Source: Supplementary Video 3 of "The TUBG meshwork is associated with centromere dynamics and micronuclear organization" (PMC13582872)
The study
The authors use live imaging, fixed-cell staining and ChIP-seq in human cells to study γ-tubulin at the centrosome and elsewhere in the cell, its spatial relation to centromeres and the nucleus between divisions, and responses to stress.

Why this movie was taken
It belongs to the live imaging of TUBG and centromeres in interphase (Fig. 4c). Live U2OS human osteosarcoma cells stably express an shRNA that lowers endogenous TUBG, an shRNA-resistant TUBG-GFP (green) and mCherry-CENP-A, a centromere marker (magenta). Grey is the transmitted-light (T-PMT) image. No drug is mentioned, and no nuclear-envelope or DNA marker is listed. One panel, a strongly magnified view, confocal, 8 frames. Z-stacks were taken every 1 min with planes 1 µm apart; the video description says maximum projections, but the figure legend says single Z-slices for this panel. No clock, labels or scale bar are visible in the frames checked.

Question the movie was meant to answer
How are the TUBG signal and the CENP-A foci arranged relative to each other, and does either change in shape, position or brightness over time?

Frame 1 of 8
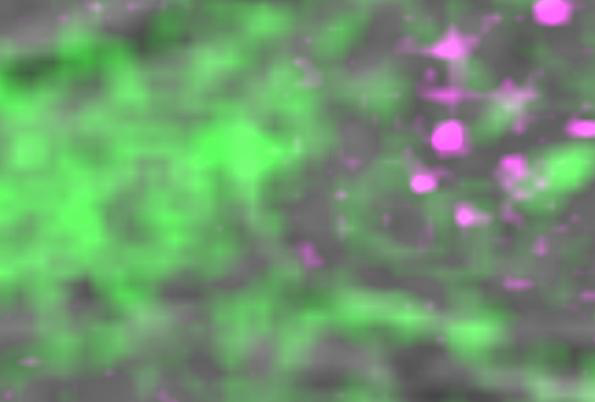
This is part of a living U2OS cell in interphase, where the nuclear envelope normally separates γ-tubulin (TUBG) in the cytoplasm from most of the chromatin. TUBG is best known from ring complexes that nucleate microtubules at the centrosome, but other work also finds large non-centrosomal pools, including some in the nucleus. CENP-A replaces histone H3 in centromeric nucleosomes and stays there throughout the cell cycle, so each strong mCherry focus should mark one centromere or a few close together. With endogenous TUBG lowered, TUBG-GFP stands in for much of the cell's pool, and the movie asks whether that pool keeps a stable arrangement around interphase centromeres.

At this moment the two proteins occupy largely separate territories. The CENP-A foci gather in one region, probably part of the nucleus, where TUBG is mostly weak. Beside them TUBG forms a dense, uneven meshwork, probably cytoplasmic, with a brighter concentration on the side facing the centromeres; this could be centrosomal, but no centriole marker confirms it. Smaller TUBG patches lie within the centromere region, one right against a CENP-A focus, and a TUBG band runs past the group. Without an envelope marker, and with a possible projection, this closeness could be overlap in depth rather than contact.

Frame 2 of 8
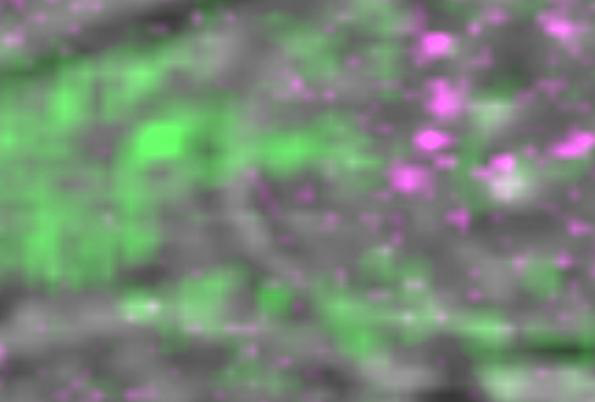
TUBG now reaches inward from the probable nuclear border as a strand pointing at the centromere group. A curved transmitted-light edge lies between the meshwork and the centromeres and is probably this border. The strand continues from the meshwork across it, is brightest about a quarter of the way to the nearest CENP-A focus in its path, and fades before reaching that focus. A compact TUBG spot stays outside the border, where the larger bright concentration has gone. The strand may be newly extended, or may have been hidden in the brighter signal a minute ago.

The main CENP-A foci keep nearly the same order and spacing. Most drift slightly toward the meshwork together with the border, which fits centromeres tethered in interphase chromatin while the whole nucleus moves a little.

TUBG signal falls by about half both in the meshwork and around the centromeres, so a focus or display change probably explains much of the thinning. The strong TUBG patch beside one CENP-A focus has largely faded. The pale spot there was already present and is mainly bright in transmitted light, so it is not a TUBG remnant. A compact spot could be a centrosome, but one interval cannot show that it is the same structure.

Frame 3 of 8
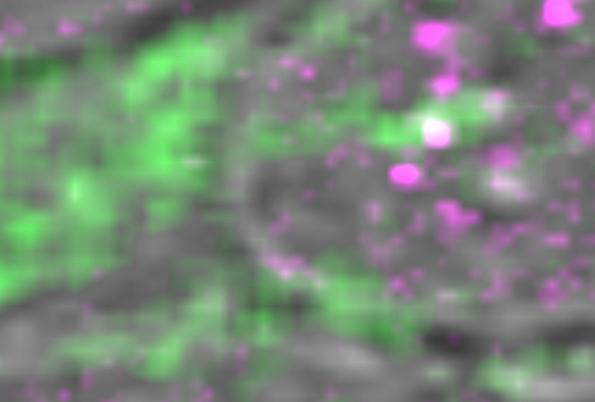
TUBG now reaches the centromere group: the strand that ended short of one CENP-A focus a minute ago overlaps it and continues a little past it. Its inner part is brightest, while the base near the probable nuclear border has dimmed. The strand may have lengthened or moved inward, or a TUBG structure already there may have come into focus. It is probably a γ-tubule, a TUBG-rich fibre. In U2OS cells, other work describes cytosolic γ-tubules that form transiently near the nuclear envelope (PMC8219688) and, in fixed UV-treated cells, γ-tubules that connect through the nuclear compartment (PMC6214090). Overlap at this resolution does not show binding.

The four-focus CENP-A chain keeps its order, so the centromeres still look anchored in chromatin. Some foci brighten and others fade, which more likely reflects depth than CENP-A turnover, because CENP-A shows almost no turnover once assembled at a centromere (PMC5472775).

The border has hardly moved since the last frame, so the strand's advance is not a shift of the nucleus. The strand lies within the nuclear outline, though possibly above or below the nucleus. The compact TUBG spot is no longer distinct among several patches, weakening its reading as a centrosome unless it left focus.

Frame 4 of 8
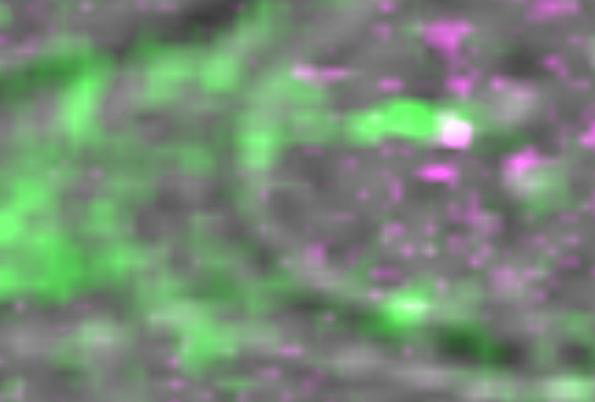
TUBG beside the centromeres has become more concentrated: the streak is now a short, bright bar that ends against the same CENP-A focus. Fainter TUBG links the bar back to a new patch along the probable nuclear border. This second consecutive frame of closeness makes a chance one-frame overlap less likely, though not stacking in depth. TUBG may be gathering into a strand or a fold of the border, or an existing structure may have come into better focus. The paler TUBG continuing past the focus has weakened.

The main CENP-A foci shift together away from the TUBG meshwork, reversing the earlier drift, and the border moves roughly with them. This suggests small movements of the nucleus or cell. The focus below the bar shifts furthest, so local chromatin motion or focus may add to this.

In the cytoplasm, the meshwork thins near the border and is stronger farther away, while the band beneath the nucleus now contains a compact TUBG spot. Without a centriole marker, that spot cannot be called a centrosome.

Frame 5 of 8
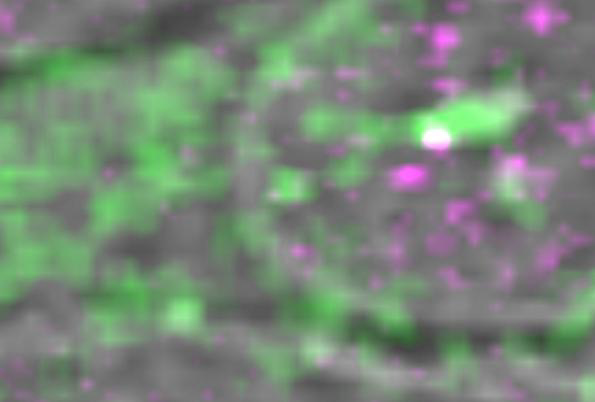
TUBG shifts past the CENP-A focus while staying beside it. A minute ago the bright bar lay between this centromere and the probable nuclear border. Now it extends from the centromere away from the border, leaving only weak patches along its former path. The bar may have slid, or a longer strand may have lost TUBG, or left focus, at one end and gained it at the other. Its far end overlaps a pale spot that is bright in transmitted light, which makes the TUBG there look whiter.

The nearby CENP-A foci keep their order but drift toward the TUBG meshwork, and the border moves the same way, opposite to the bar's shift. Movement of the whole nucleus therefore cannot explain the change, and TUBG does not look rigidly fixed to this centromere. Yet the overlap has lasted three frames, so the two may share a neighbourhood, though stacking in depth remains possible.

Fainter TUBG patches appear just inside the border, and the compact spot beneath the nucleus is gone, again giving no sign of a stable centrosome.

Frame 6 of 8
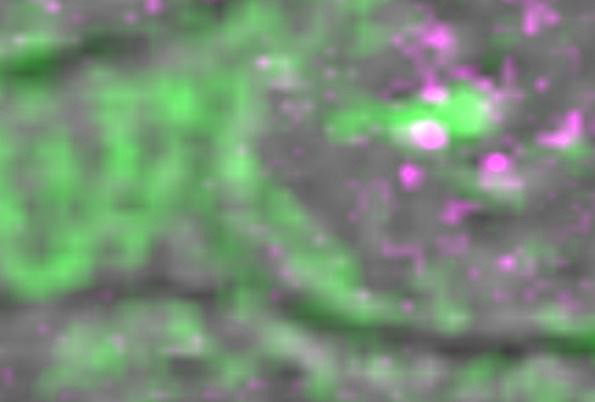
TUBG stays beside the same CENP-A focus for a fourth frame, but now extends to both sides of it. Its far end has drawn back while TUBG reappears on the side facing the nuclear border, which weakens one-way sliding as the explanation for the last interval. A strand that gains and loses TUBG along its length, or tilts through the focal plane, fits better. A second CENP-A focus on the strand's opposite side is brighter and now touches it, so TUBG appears to run between two centromeres, though a link is unproven.

The centromeres largely keep their order, with another slight drift toward the meshwork.

TUBG has also become more continuous along the probable nuclear border, while the patches just inside it have disappeared. Other work reports TUBG associated with the nuclear envelope and lamina, so this could be a rim-associated pool. Recruitment from those patches is possible, but a focus shift could both reveal the rim and hide them.

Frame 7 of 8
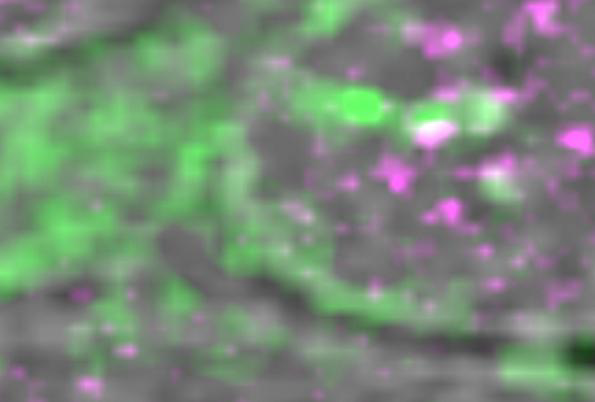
TUBG keeps its place beside the same CENP-A focus for a fifth frame, but the strand there has broken into a row of patches. The brightest now lies on the side facing the probable nuclear border, with a fainter tail reaching back toward it. A smaller patch sits on the centromere and a pale one remains beyond. TUBG's weight has thus swung away from the border and back since frame 4, which fits a persistent strand whose TUBG content or tilt varies better than steady transport. The second CENP-A focus has weakened to a thin streak, so the suggested bridge between two centromeres loses support.

Neighbouring centromeres make small shifts in different directions while the border hardly moves, consistent with local chromatin motion or focus changes.

TUBG along the border persists, about as bright and as continuous as a minute ago, strengthening the case for a rim-associated pool. The cytoplasmic meshwork has rearranged around a TUBG-poor, elongated gap just outside the border, possibly an organelle excluding TUBG.

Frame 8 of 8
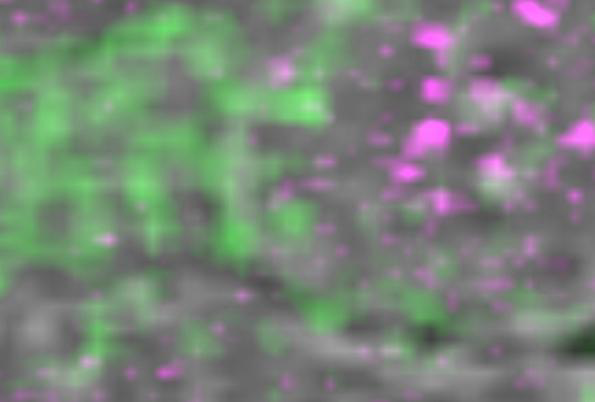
TUBG withdraws from the CENP-A focus it had accompanied for five frames: the part of the strand on and near that centromere is gone, while the part nearer the probable nuclear border remains. The remaining bar runs inward from the border for nearly half the distance to the centromere and joins the cytoplasmic meshwork at its base. The strand may have retracted, lost TUBG at its inner end, or tilted out of focus there. The centromere stays in place and bright and the border is as sharp as before, so a loss of focus across the whole area is unlikely. The closeness lasted minutes but was not fixed.

The two pale spots within the centromere group remain, but they now carry little or no TUBG signal above the transmitted light, so they do not show TUBG left behind at these centromeres. TUBG along the lower border has broken into patches, while it persists along the side facing the meshwork, which weakens the case for a continuous rim pool. The TUBG-poor gap outside the border is no longer distinct.

Across the movie, centromeres largely keep their order, as expected for chromatin-anchored CENP-A, while TUBG extends from the border to one of them and withdraws within minutes. Whether they physically interact remains unresolved.

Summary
In interphase, CENP-A marks centromeres held within chromatin, while γ-tubulin (TUBG) is shared between soluble, centrosomal and other pools. Here the main centromeres largely kept their order for 7 min, drifting partly with the probable nuclear border, whereas TUBG was rearranged between most one-minute frames. At 0 min a dense TUBG meshwork, probably cytoplasmic, lay beside the centromere group. At 1 min a TUBG strand ran inward from the border but stopped short of the centromeres, and at 2 min it overlapped one CENP-A focus. TUBG was concentrated on the border side of that focus at 3 min, mainly beyond it at 4 min, on both sides at 5 min, and in a broken row at 6 min. At 7 min the inner part was gone and a bar remained from the border to nearly half the distance, while the centromere stayed bright. TUBG lined the border continuously at 5 and 6 min, then broke up along its lower part. The strand is probably a γ-tubule that extended and withdrew, but remodelling, movement and tilt through focus could all contribute. The halving of TUBG signal between 0 and 1 min is probably largely a focus or display change. No stable centrosome was identified.

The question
The movie answers this partly. CENP-A foci and most TUBG occupy separate territories, but a TUBG strand reaches from the nuclear border to one focus. It lies beside or over that focus from frame 3 to frame 7, about 2 to 6 min, and has left it in frame 8. During this time TUBG changes shape, position and brightness, and its largest shift, in frame 5, runs opposite to the movement of the nucleus. CENP-A foci mostly keep their arrangement; their shape and brightness changes more likely reflect depth and noise than protein turnover. The movie does not show binding, a bridge between centromeres, or that the strand is inside the nucleus. Seven minutes, one region and uncertain projection limit the conclusion.

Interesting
1. The TUBG strand enters the nuclear outline from the border and later has a TUBG-poor stretch between it and the border, at 5 and 6 min. It could lie in a fold of the nuclear envelope: some invaginations carry a cytoplasmic core with cytoskeletal elements into the nucleus (PMC9243388). It could instead lie in nucleoplasm, or over the nucleus. Confidence is low. A lamin or envelope marker with fast, fine z-stacks, plus a microtubule marker, would test this.

2. Two pale spots among the centromeres are bright in transmitted light in all eight frames and keep nearly constant positions relative to the centromeres, so they are probably nuclear bodies, perhaps nucleoli. TUBG adjoins them in some frames but not clearly at the end. Other work in U2OS cells places TUBG-rich bodies at nucleolus-like domains (PMC8219688). Confidence is low. A nucleolar marker with fluorescence-only 3D imaging would show whether TUBG gathers there.

3. TUBG forms a continuous layer along the border in frames 6 and 7 and is broken along its lower part in frame 8. This could be temporary enrichment at the envelope, or a tilt bringing the rim into focus. Confidence is low. Measuring the ratio of TUBG-GFP to a lamin marker along the whole rim in 3D would separate these.

